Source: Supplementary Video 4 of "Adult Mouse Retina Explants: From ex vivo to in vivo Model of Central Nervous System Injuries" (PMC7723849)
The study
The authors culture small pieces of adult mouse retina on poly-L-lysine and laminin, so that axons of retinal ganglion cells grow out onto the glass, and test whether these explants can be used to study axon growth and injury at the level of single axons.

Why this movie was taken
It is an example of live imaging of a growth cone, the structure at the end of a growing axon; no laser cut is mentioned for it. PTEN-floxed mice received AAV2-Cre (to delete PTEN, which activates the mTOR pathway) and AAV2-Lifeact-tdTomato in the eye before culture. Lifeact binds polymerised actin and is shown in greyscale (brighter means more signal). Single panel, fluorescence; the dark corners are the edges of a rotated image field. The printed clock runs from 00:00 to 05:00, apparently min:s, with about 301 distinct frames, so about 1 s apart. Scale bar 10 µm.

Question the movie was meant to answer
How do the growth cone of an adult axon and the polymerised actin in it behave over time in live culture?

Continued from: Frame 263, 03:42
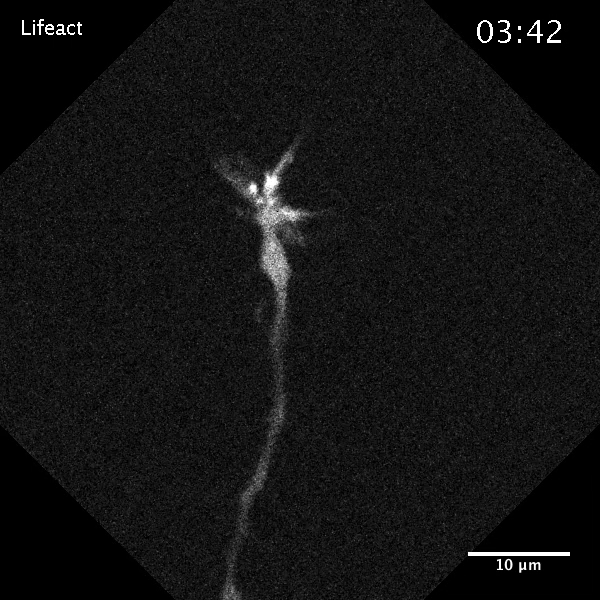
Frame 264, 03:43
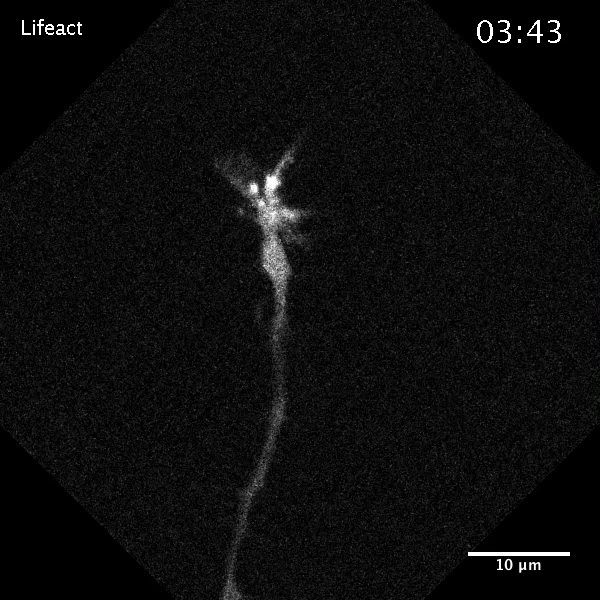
The growth cone again holds its overall layout for this second. The dense F-actin foci, narrow waist and shaft stay put, so any change is confined to the thin, peripheral actin.

The neighbouring bundle's distal part now looks like an evenly filled fan, with no dim centre. That weakens my suggestion of two splayed strands joined at the tip. A thin veil of loosened filaments, probably with some mesh between them, fits better, and the apparent loop may have been noise.

The flank bundle loses its sharp, dense streak and looks blunter, while the veil beside it spreads slightly. Because the hub keeps its brightness, the field-wide dimming does not fully explain this. The bundle may be splaying, but one second is very short for substantial disassembly, so tilting out of focus is at least as likely. The fainter outer tips are not good evidence of retraction.

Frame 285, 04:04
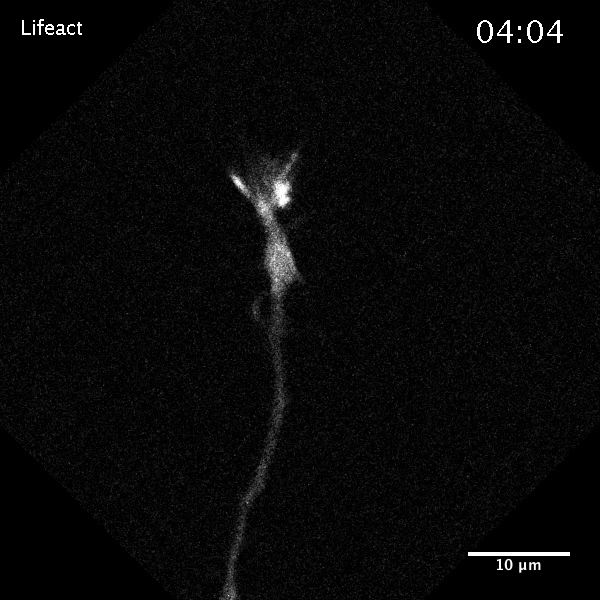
The growth cone is dismantling its hub and flank bundle and rebuilding dense F-actin in two separate forward arms. The flank bundle and its spikes thin out between about 03:46 and 03:57, so the blunting I noted was probably the start of real loss or withdrawal, although sinking out of focus remains possible.

The neighbouring bundle's focus lengthens and merges into the neck by 03:54, consistent with rearward flow and myosin pulling. Its veil narrows into an arm, which gains a dense rod about 2 µm long near its tip by 04:04, probably through rebundling and assembly.

The central bundle's focus first loosens, then becomes denser again. A short side spike appears beside it by 04:00, and by 04:04 a two-lobed node has replaced them both, suggesting that the spike folded in. The dim gap behind this node may reflect weakened coupling or bending out of focus.

The waist fills temporarily, then narrows again as the swelling becomes wedge-shaped with a pointed rear corner, perhaps under adhesive tension. The shaft still does not elongate.

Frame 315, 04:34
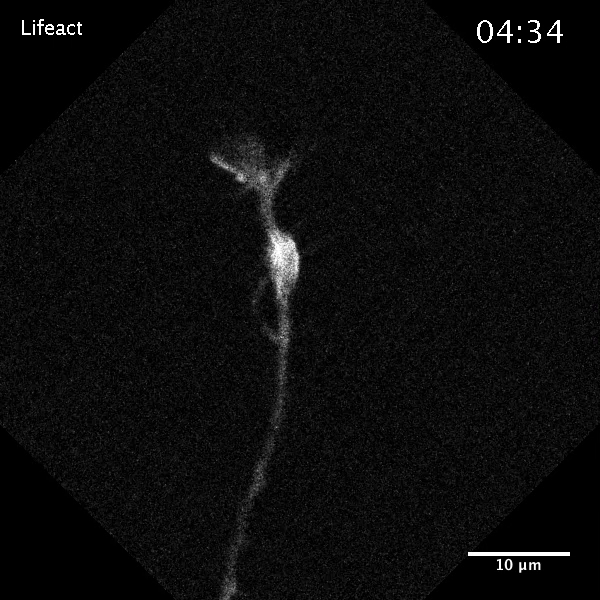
The growth cone is hauling its front actin node back through the neck and into the swelling, the largest rearward transfer so far. The two-lobed node joins the hub by 04:14, so the dim gap behind it was no lasting loss of coupling. It then stretches into a dense streak along the neck by 04:19, runs along one flank of the swelling by 04:24 and spreads inside it by 04:34. It travels about 6 µm overall, slowly at first and then at roughly 0.4 µm/s between 04:14 and 04:24, suggesting myosin II contraction added to flow. As the F-actin arrives, a short bundle splays from the swelling's shoulder at 04:20-04:24 and folds into its rim. The swelling changes from a wedge to an oval and the neck becomes longer and thinner, with the fork 1-2 µm farther forward, perhaps because cortical tension rises.

The front is rebuilt meanwhile: the old outer arm fades, then a bright spot lengthens into a kinked bundle by 04:29 and straightens to about 4 µm, beside a faint veil. Next to the shaft, an arched filopodium brightens, hooks, then dims to an arc, through local actin turnover or tilting. The swelling and shaft make no clear advance, so this pull is not yet moving the axon forward.

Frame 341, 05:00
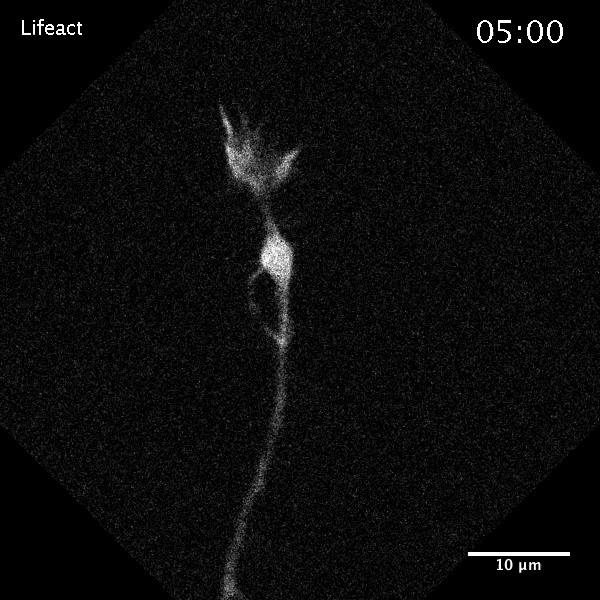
The growth cone is reopening its front into a broad, webbed fan, while the F-actin just hauled into the swelling disperses. The outer bundle swings from sideways to forward, carrying its tip about 5 µm in 26 s. A dense focus forms at its root by 04:40, shifts to the fork by 04:47 and spreads out by 04:51. The veil then becomes a spiky mesh spanning most of the fan, probably through unbundling plus branched assembly. The opposite arm condenses, and the foremost filopodium ends about 2 µm beyond the earlier veil.

The swelling loses its streaks and shortens from the rear, as if F-actin were depolymerising and cytoplasm redistributing. The arched filopodium now bridges swelling and shaft persistently, favouring attachment at both ends over tilting.

The neck thins and the fork moves slightly rearward, so in this interval only the periphery advances. Across five minutes, however, the axon has lengthened: the swelling and the leading tip lie about 6 µm ahead of where they began, and new shaft occupies the swelling's old place. Most of the swelling's share came before about 02:30, so the later stall may reflect weaker coupling of actin flow to adhesion.

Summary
This regrown retinal ganglion cell axon advances by remodelling its tip. Filopodia and veils form at the front, F-actin is drawn rearward, and cytoplasm follows. F-actin is repeatedly bundled, splayed and rebuilt within seconds: a straight bundle at 00:00, two arms at 01:33, a streak through a filled body at 02:24, a three-bundle hub at 03:41 and a webbed fan at 05:00. Dense F-actin moved rearward at about 0.2 µm/s at 02:28–02:55 and at up to about 0.4 µm/s at 04:14–04:24.

Over any few seconds the axon hardly lengthens, but the steps add up. The swelling and the leading tip each end about 6 µm ahead of their starting positions and the fan's base about 8 µm ahead. The shaft farther back stays nearly fixed and new shaft lies where the swelling was, so stage drift cannot explain this. The swelling's rear covered about 5 µm by 02:24 and only about 1 µm afterwards, while the leading tip gained another 3–4 µm.

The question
The movie answers this partly. It clearly shows that an adult growth cone stays highly dynamic in culture: polymerised actin alternates between tight bundles (00:00, 01:33), dense foci (03:41) and a spread fan (05:00), with some directed rearward transfers. Comparing 00:00, 02:24 and 05:00 shows net advance averaging about 1.2 µm/min, despite the rearward actin movement.

It does not show how actin drives that advance. Lifeact reports neither single-filament flow nor adhesion, myosin or microtubules. Filopodia also swing in and out of the focal plane, and display brightness appears to vary between frames, so a bright spot or a dimmer bundle need not mean assembly or loss. One PTEN-deleted axon over five minutes, without a PTEN-intact comparison, cannot reveal PTEN's effect or typical behaviour.

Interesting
1. The swelling advanced about 5 µm by 02:24, then about 1 µm, although actin remodelling continued. Forward movement may require intermittent adhesion or microtubule entry. The paper's transmitted-light movie (Video 1) shows what looks like the same axon, with a matching swelling, loop and shaft; there the swelling stays put for 8 min while the neck thickens toward shaft calibre and the fan moves on. The axon may thus lengthen by consolidating its neck and leaving the swelling behind. I am confident of the slowdown but not its cause. Longer imaging with EB3 and paxillin reporters, with and without blebbistatin, would test this.

2. F-actin travelled as discrete clumps, but these may not all be the same thing. The bright spots at 00:17 and 02:40 each ended with a filopodium sweeping out within two or three seconds, so they were probably standing filopodia seen end-on; filopodia of other cells sweep and buckle (PMC8960877). The clump that reached the swelling by 04:34 followed a continuous path and fits myosin-driven retrieval better. I am fairly sure of the movements but not the mechanism. Volumetric imaging, photoactivatable actin and myosin II inhibition would separate tilting, transport and reassembly; a cytosolic volume marker would test whether the swelling's later brightness reflects F-actin.

3. A looped process bridges the swelling and new shaft at 05:00, its lower foot lying close to where the swelling's rear began. It may be a filopodium left attached as the growth cone passed, or an early branch. The loop is clear; its origin is uncertain. Membrane labelling, interference reflection and tubulin imaging could distinguish these.

